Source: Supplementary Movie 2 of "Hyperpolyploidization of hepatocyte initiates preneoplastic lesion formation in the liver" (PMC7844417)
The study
The authors study DNA content and cell division in mouse liver cells (hepatocytes) after the carcinogen diethylnitrosamine (DEN). Mice received one injection of DEN or saline at 15 days of age; hepatocytes were isolated at about 25 days, grown on collagen-coated plates and filmed from 24 h after seeding.

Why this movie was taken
It is one of a set of example recordings used to classify how single hepatocytes behave around cell division. It is a single-panel, label-free phase-contrast view (20x dry objective); there are no fluorescent markers. The cyan arrow points to the nucleus of the cell to follow; other hepatocytes surround it. Images were taken every 10 min; the printed clock runs from 00:00 to 10:40 (hours:minutes, judging from the interval and 65 frames). There is no scale bar in the frames shown. The paper does not say whether this cell came from a saline- or DEN-injected mouse.

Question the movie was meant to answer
What happens to the marked hepatocyte, its nucleus and its outline over the recording, and what is its state at the end?

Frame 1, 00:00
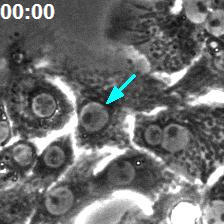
These are young mouse hepatocytes, flattened on collagen and pressed against one another, with phase-bright borders where neighbours meet. Phase contrast shows differences in refractive index, so the nuclei stand out as smooth discs with dark nucleoli, where ribosomes are assembled, in a cytoplasm made granular by organelles, probably mostly mitochondria with some lipid droplets.

In the liver, hepatocytes near weaning often copy their DNA and enter mitosis but fail to complete cytokinesis, leaving two nuclei in one cell. A later division, with both chromosome sets on a common spindle, can yield cells with a single polyploid nucleus. DEN is activated by hepatocyte cytochrome P450s into a DNA-alkylating agent, and the resulting damage could alter whether cells enter, complete or abandon division. The recording tests this one cell at a time.

The marked hepatocyte is in interphase: its single large nucleus has a sharp, continuous rim and a prominent nucleolus, with no condensed chromosomes, and the cell is spread rather than rounded. Its nucleus is larger than several neighbouring ones, which may reflect higher DNA content or G2, though size alone cannot settle it. The neighbour in the close-up appears binucleate, with two touching nuclei of unequal size, so their DNA content may differ. Whether the marked cell will divide cannot yet be told.

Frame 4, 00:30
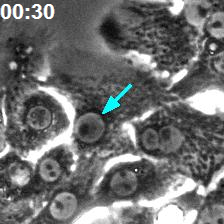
The marked hepatocyte is still in interphase, with no visible step towards mitosis. Its single nucleus keeps a complete, round rim. The nucleolus now stands out as one compact dark body, but the two nucleoli of a small neighbouring hepatocyte sharpen over the same half hour, so focus probably accounts for some of that contrast. In prophase, chromatin condenses into threads and the nucleolus fades as ribosomal RNA synthesis shuts down; neither is visible here. The cell could be in G1, S or G2, because phase contrast does not report DNA replication.

What does change is the arrangement of the cell sheet. The marked nucleus moves together with those of the two cells beside it, while the binucleate neighbour shifts much less, so the movement is not just stage drift. The bright border below the marked cell breaks up between 00:10 and 00:30, probably as cells spread on the collagen and close or overlap a gap, driven by actin-based protrusion and contraction. The binucleate neighbour keeps its two nuclei.

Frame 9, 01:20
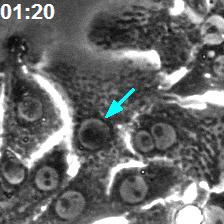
The marked hepatocyte's nucleus darkens inside, which could be the start of prophase but could equally be a local loss of focus. From about 00:50 its compact nucleolus loses its outline, and by 01:20 a broad, ill-defined dark area fills the middle of the nucleus, while the rim is still traceable all round. Chromatin condensing inside an intact nuclear envelope while the nucleolus disassembles would look like this. In other cells, CDK1–cyclin B drives both, by promoting condensin activity and shutting off ribosomal RNA synthesis. If that is happening here, the cell was already in or near G2 at the start.

The neighbours do not settle it. Both nuclei of the binucleate cell, and the small hepatocyte with two nucleoli, keep sharp nucleoli, so the whole field has not lost focus. But the hepatocyte pressed against the marked cell on its left shows its nucleoli only as faint rings with bright centres, as objects off the focal plane do, and its nucleus dims over the same interval. Chromosome threads are not resolved. The cell has not rounded up, and neither envelope breakdown nor a metaphase plate is visible. Surrounding hepatocytes keep shifting their borders.

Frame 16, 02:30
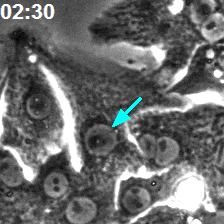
The marked hepatocyte has not gone on into mitosis. Its nucleus keeps a complete rim, the cell stays spread, and the broad dark area seen at 01:20 has drawn in to a smaller, off-centre patch by 02:30, resembling a nucleolus again. This weighs against prophase: about 100 minutes after the first change at 00:50, the envelope has not broken down, whereas prophase in most cultured mammalian cells takes tens of minutes. The nucleus more likely rose or tilted out of focus, and the left-hand neighbour's nucleus, whose nucleoli still look off-focus, is now similarly dark inside its rim. A long G2, or a pause or reversal in early prophase, remains possible, since DNA damage can delay entry, but this cell's treatment is unknown.

Around it, the cells are pushing together. The marked cell and its left-hand neighbours shift toward the binucleate cell, their shared border becomes a more continuous bright ridge, and the smaller of its two nuclei narrows, probably squeezed by actomyosin tension and crowding.

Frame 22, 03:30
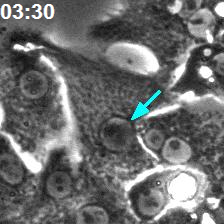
The marked hepatocyte still has not entered open mitosis. Its nucleus keeps a closed rim and the cell stays spread, but the off-centre patch at 02:30 blurs again into a broad dark interior by 03:30. The nearby mononuclear cell with two nucleoli keeps both distinct, so a uniform focus change is not the whole explanation. Prolonged G2 or early chromatin condensation with nucleolar breakdown is plausible, but so is local tilting, and no chromosome threads are resolved. The nucleus now covers about a third more area than at the start. That would fit G2 growth, but the two left-hand neighbours' nuclei have broadened by about half, so general flattening on the collagen is the simpler reading.

The marked nucleus moves closer to the border with the binucleate cell. In that neighbour, the smaller nucleus becomes round again and a gap opens beside the larger one, which takes a domed shape, its flat side facing a rounded, phase-bright body that has moved in next to it. The earlier squeezing was brief; the forces on these nuclei, probably from cytoskeletal tension and crowding, shift within an hour. The separation also supports two distinct nuclei rather than one lobed nucleus, with no cell division seen.

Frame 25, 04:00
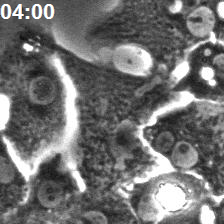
The marked hepatocyte has probably now entered open mitosis. Its nuclear rim is still traceable, though fainter, at 03:50, and by 04:00 it is lost, leaving a dark central area with paler, irregular zones on opposite sides. This fits envelope breakdown, in which CDK1 phosphorylates lamins and nuclear pore proteins so that spindle microtubules can reach the chromosomes. The dark area may be condensed chromosomes and the paler zones organelle-poor spindle regions, but neither a metaphase plate nor a spindle is resolved.

The borders change at the same time, which makes a focus shift alone less likely. The broken edge facing the binucleate cell becomes continuous by 03:50 and thickens by 04:00, as does the left-hand border, probably as the cell starts to thicken and pull in by cortical actomyosin tension. Nearby nuclei keep their rims. Entry at this point means the cell had reached late G2 or prophase shortly before. It does not show that the dark interior seen on and off since 00:50 was condensed chromatin, because the off-focus left-hand neighbour darkened too and has not entered mitosis.

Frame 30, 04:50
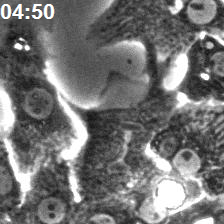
The marked hepatocyte is in open mitosis. A round outline with a dark centre appears at 04:10, but its radius is only about three-quarters that of the nucleus at 03:50, and it is gone by 04:20. It is therefore probably the edge of an organelle-free spindle region around the chromosomes, although a shrinking nucleus whose envelope opens only then cannot be excluded; breakdown falls between 03:50 and 04:20. Pale, angular zones that change shape from 04:20 to 04:40 give way to thin lines and a short bar by 04:50. They could be organelle-poor spindle space, with the bar perhaps chromosomes seen edge-on, but no plate or separating chromosome sets are resolved.

The cell also pulls its free edge back from the smooth, probably cell-free area. Two gaps merge as the cytoplasmic strand between them thins and breaks by 04:40, while a speck in the gap stays put. This fits cortical contraction and weakened adhesion in mitosis, though ordinary edge retraction could do it. By 04:50 a thin sheet, probably a lamella, covers part of the gap. The border facing the binucleate cell breaks up, so full rounding is not evident.

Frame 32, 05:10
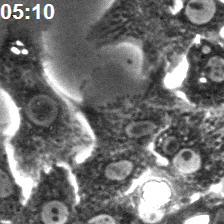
The marked hepatocyte is leaving mitosis and has built two nuclei. At 05:00 two pale, irregular bodies lie well apart where the bar and a faint lower patch were at 04:50; by 05:10 both are smooth ovals with clear edges. Chromosomes have evidently separated and are decondensing as nuclear envelopes re-form, which in other cells follows cyclin B destruction and reversal of CDK1 phosphorylation. The 04:50 bar was therefore probably one separated chromosome set in late anaphase or telophase, not a metaphase plate. Envelope loss to visible daughter nuclei took about 40–70 minutes, depending on when the envelope opened, an ordinary pace for cultured cells.

Neither nucleus yet shows a compact nucleolus. The thin line between them breaks into faint strands, perhaps spindle midzone remnants, and no furrow or bright border divides the cytoplasm. In a companion recording, a hepatocyte that divides completely rounds into a bright body and is deeply furrowed before its daughter nuclei become visible, so this cell is already behaving differently. Cytokinesis is probably failing, though a late furrow cannot be excluded. The lamella keeps spreading into the gap, consistent with renewed adhesion after mitosis.

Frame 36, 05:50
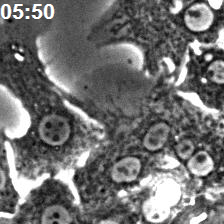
The marked hepatocyte is in early interphase with two nuclei, and I see no sign that it is splitting. Both daughter nuclei swell from narrow ovals to broader ones, each covering about a third more area at 05:50 than at 05:10, probably as chromatin decondenses and the new pores import protein. Much of the swelling is visible by 05:30, before the microscope is refocused at 05:40–05:50, so it is not a focus effect. Dark patches appear inside them, already faint in the lower nucleus by 05:20 and probably nucleoli re-forming as ribosomal RNA synthesis resumes. Their sharpness at 05:50 owes much to the refocusing, so the pace of that recovery cannot be read here.

About 50 minutes after separated nuclei appeared, continuous granular cytoplasm still lies between them, without furrow or border. Failed cytokinesis is now more likely, although a thin, low-contrast boundary could be missed. The lamella keeps spreading across the gap, and the bright border with the binucleate neighbour shrinks, probably as the cells press together or overlap, perhaps helped by the new focus.

The left-hand neighbour's four nucleoli become sharply dark only after refocusing. That interphase nucleus had simply lain off the focal plane, so a dark, blurred nuclear interior is weak evidence for prophase in this culture.

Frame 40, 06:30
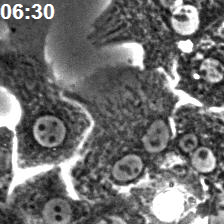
The marked hepatocyte is settling into interphase with two nuclei, and it still shows no furrow between them. Both keep smooth, closed rims as the upper one broadens, and the dark patches in the lower nucleus become more distinct, consistent with nucleoli continuing to re-form. About 90 minutes after separated nuclei appeared, granular cytoplasm runs between them. They have not moved apart; the gap between their facing rims is only about half its width at 05:10, partly because both have swollen and partly because their centres lie about a tenth closer. Daughter cells usually pull apart as they respread, so failed cytokinesis gains support.

The border with the binucleate neighbour urges caution: it is nearly invisible at 05:50, then returns as a bright line by 06:20, although these are separate cells throughout. A missing bright line therefore cannot alone prove a shared cytoplasm.

The smooth lamella becomes granular from about 06:10, as organelles probably move in behind the actin-rich edge, perhaps along microtubules, while the cell respreads. The left-hand neighbour's broken edge joins into one continuous ridge by 06:30, probably through border tension and slight edge retraction; its single nucleus is unchanged.

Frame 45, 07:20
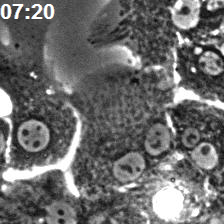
The marked hepatocyte remains undivided, its two nuclei settling further into interphase. About 140 minutes after separated nuclei appeared, their centres are about 15% closer than at 05:10, and granular cytoplasm still runs between them with no furrow or ridge. Failed cytokinesis is now the best reading, although a closely pressed, low-contrast boundary is still not excluded. The upper nucleus loses the small point on its rim and becomes a smooth oval, probably as the new envelope evens out. Each nucleus keeps dark bodies inside, consistent with active nucleoli.

The cell also gains ground. Its left-hand neighbour shifts away, nucleus and border together, quickly at first and then more slowly, while the daughter nuclei move far less, so this is not stage drift. The marked cell's cytoplasm fills the space, and the angled border relaxes into a smooth arc. Its post-mitotic spreading may be pushing the neighbour, or the neighbour may be contracting away; border tension would round the edge either way. That neighbour's nucleus keeps its nucleoli, showing no sign of mitosis.

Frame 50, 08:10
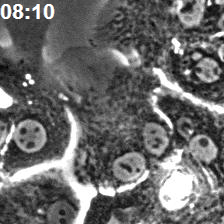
The marked hepatocyte remains binucleate and is spreading again over the free space. About 190 minutes after separated nuclei appeared, both keep stable nucleoli, including an elongated one in the lower nucleus, and their spacing has hardly changed since 07:20. From 07:40 a smooth lamella advances into the gap, quickly between 07:50 and 08:10, with granular cytoplasm following. This is probably actin-driven protrusion with organelles moving in behind.

The cell's lower border becomes nearly continuous at 08:00, joining the left-hand junction as a darker cell area appears below, probably as the contact there tightens or the edges thicken. This border curves around the outside of the lower nucleus and does not pass between the two, so both nuclei now sit within one visible outline, which strengthens the failed-cytokinesis reading.

Where the cell meets its right-hand neighbours, the bright junction opens into two lines and the upright border above fades by 07:50, probably as edges spread over or under one another.

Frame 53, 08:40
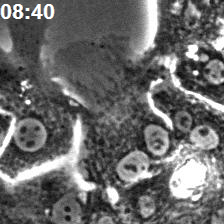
The marked hepatocyte remains binucleate, about 220 minutes after separated nuclei appeared. Its lower nucleus shifts slightly toward the upper one and gains a small point, probably from uneven cytoskeletal pull. A thin bright line below the upper nucleus reaches toward the cleft between them but does not pass through, so I do not read it as a furrow.

The main change is among its neighbours. The upper-right hepatocyte pulls back, fastest between 08:20 and 08:30, leaving a steep, phase-bright edge; actomyosin contraction or lost adhesion would explain this. Its corner contact with the binucleate neighbour thins and opens, exposing a thin, probably lamellar, sheet. The marked cell's lamella remains spread in the enlarged gap, and its border with the left-hand neighbour sharpens.

A nucleus comes into view below as the lower border fragments, probably from a cell moving in. That border was therefore transient, so I gave it too much weight at 08:10 as evidence for failed cytokinesis.

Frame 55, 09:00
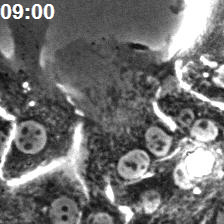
The marked hepatocyte remains binucleate, about 240 minutes after separated nuclei appeared, while its spread edge fills space left by the retreating upper-right neighbour. Both daughter nuclei keep dark nucleoli and are drawing together again after the steady spacing up to 08:10: their centres are now nearly 30% closer than at 05:10, and only a narrow strip of cytoplasm separates the rims. The thin line beside them still does not enter the cleft, so failed cytokinesis remains the best reading. The point on the lower nucleus is gone by 08:50, but the nucleus keeps moving inward, so whatever pulls or pushes it outlasts that brief shape change.

The neighbour's nucleus moves away with its edge, which tilts and broadens into a bright slope: the cell body is withdrawing, probably by contraction and loss of adhesion. Where it has left, a low sheet persists, and a dark, lens-shaped thickening appears on its margin at 08:50 and lengthens by 09:00. This is probably an actin-rich ruffle on the marked cell's lamella, though it could be material left by the neighbour.

Below, the left-hand junction's thick foot thins into a downward strand and the remaining border pieces shift, so contacts there are still being remodelled.

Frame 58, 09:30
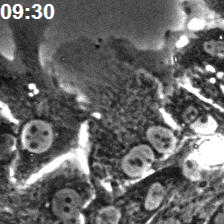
The marked hepatocyte remains binucleate about 270 minutes after separated nuclei appeared. Its nuclei lie slightly closer, and granular cytoplasm with a rounded front extends into the thin sheet near the right-hand neighbour, probably as organelles follow the spread edge. By 09:20 a long, nearly straight border runs along the outer side of both nuclei, and at 09:30 it still does not enter the cleft. This supports failed cytokinesis, although these borders have proved changeable.

The upper-right neighbour keeps its steep, phase-bright edge until 09:20, then abruptly flattens by 09:30. Dark granular cytoplasm and an oval nucleus come into view, leaving only bright beads at its margin. Contraction has probably given way to re-adhesion and spreading, so the withdrawal I described at 09:00 was temporary. The dark ruffle on the sheet also fades by 09:30, consistent with short-lived actin protrusion. Below, a neighbour's nucleus lengthens, probably as that cell stretches or squeezes alongside.

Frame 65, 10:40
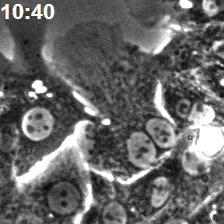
The marked hepatocyte ends the recording as one binucleate interphase cell, about 340 minutes after separated nuclei appeared. The lower nucleus turns more upright and draws up beside the upper one until their rims nearly touch. This completes a gradual approach that has brought their centres about 40% closer since 05:10, with most of the later stage coming after 08:10. The facing sides flatten against each other, and the lower nucleus covers about a quarter to a third more area than the upper. Both keep dark nucleoli, and no border enters the cleft. From 09:50 the border pieces below join into a nearly continuous line around the outside of the pair. Mitosis followed by failed cytokinesis therefore remains the best reading, although phase contrast cannot prove a shared cytoplasm. If each nucleus received a full chromosome set, the cell's total DNA is twice its pre-replication amount; absolute ploidy and any DEN effect remain unknown.

Granular cytoplasm keeps filling the lamella, probably as organelles follow the spread edge, while the upper-right neighbour spreads back and narrows the gap. The marked cell's edges with its left and right neighbours sharpen into bright ridges, and the left-hand junction hooks over its cytoplasm, so contacts are still being remodelled by adhesion and cortical tension, probably.

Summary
Hepatocytes often make binucleate cells by completing nuclear division without cytokinesis. The marked hepatocyte probably does this. It starts as a spread interphase cell with one large nucleus and a compact nucleolus (00:00). From about 00:50 its nuclear interior darkens and blurs on and off; this could be early chromatin condensation, but a non-dividing neighbour lying off focus looks similar. The nucleus broadens by about a third before mitosis, as do its neighbours' or more, so general flattening probably explains that. The nuclear outline is lost between 03:50 and 04:20, fitting envelope breakdown. Two separated nuclei appear by 05:00 and have smooth rims by 05:10, so open mitosis takes roughly 40–70 minutes. No plate or spindle is resolved. By 05:50 the daughter nuclei have swollen by about a third and show dark patches, probably nucleoli returning, though refocusing sharpens them. No furrow appears between them. From about 04:50 the cell spreads a lamella into the adjacent gap and granular cytoplasm follows, while contacts with its neighbours keep being remodelled. The two nuclei approach gradually, first up to about 07:20 and again from about 08:10, until they nearly touch at 10:40.

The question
The marked hepatocyte divides its nucleus once, probably fails cytokinesis, and ends as a single binucleate interphase cell. It begins mononuclear (00:00), loses its nuclear outline by 04:20, has two nuclei by 05:00–05:10, and still has both at 10:40. Its outline changes with contraction, spreading and shifting contacts, but no furrow and no lasting border forms between the nuclei, and at 10:40 the border runs around the pair. The study's own caption for this recording likewise describes failed cytokinesis without a contractile ring, giving one binucleate cell; the ring itself is not visible in phase contrast. The movie answers the question clearly for nuclear division and the two-nucleus end state. It is less direct on failed cytokinesis, because bright borders between known separate cells also fade at times. It does not show ploidy, treatment or any DEN effect.

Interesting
The daughter nuclei approach from soon after mitosis: their centres end about 40% closer than at 05:10. Microtubules or centrosomes might gather them, perhaps favouring a shared spindle later, but respreading and crowding could also push them. The movement is certain, the cause is not. Filming labelled centrosomes and microtubules, with and without nocodazole, would test this.

The cell never fully rounds up, and no furrow is seen. In companion recordings, a hepatocyte that divides and one that fails at abscission both round into bright bodies, and in the dividing cell the furrow is obvious at this frame rate. Work on rodent hepatocytes links ring failure to missing RhoA at the cleavage plane (PMC3485502), whereas human hepatocyte organoids furrow and then regress over half an hour to 2.5 hours (PMC11090133); so slow a regression should have been caught here. Strong adhesion or weak cortical contraction might prevent ingression. I am fairly sure of the incomplete rounding and unsure of the cause. Imaging RhoA activity and myosin II, on softer or less adhesive collagen, would help.

The binucleate neighbour's smaller nucleus covers about half the area of its larger one, whereas the marked cell's pair ends only about 1.3-fold different. The neighbour may have segregated chromosomes unequally, or its nuclei may differ in replication or flattening. The size difference is clear; DNA content is a guess. Integrated DNA staining, chromosome FISH and EdU labelling would separate these.

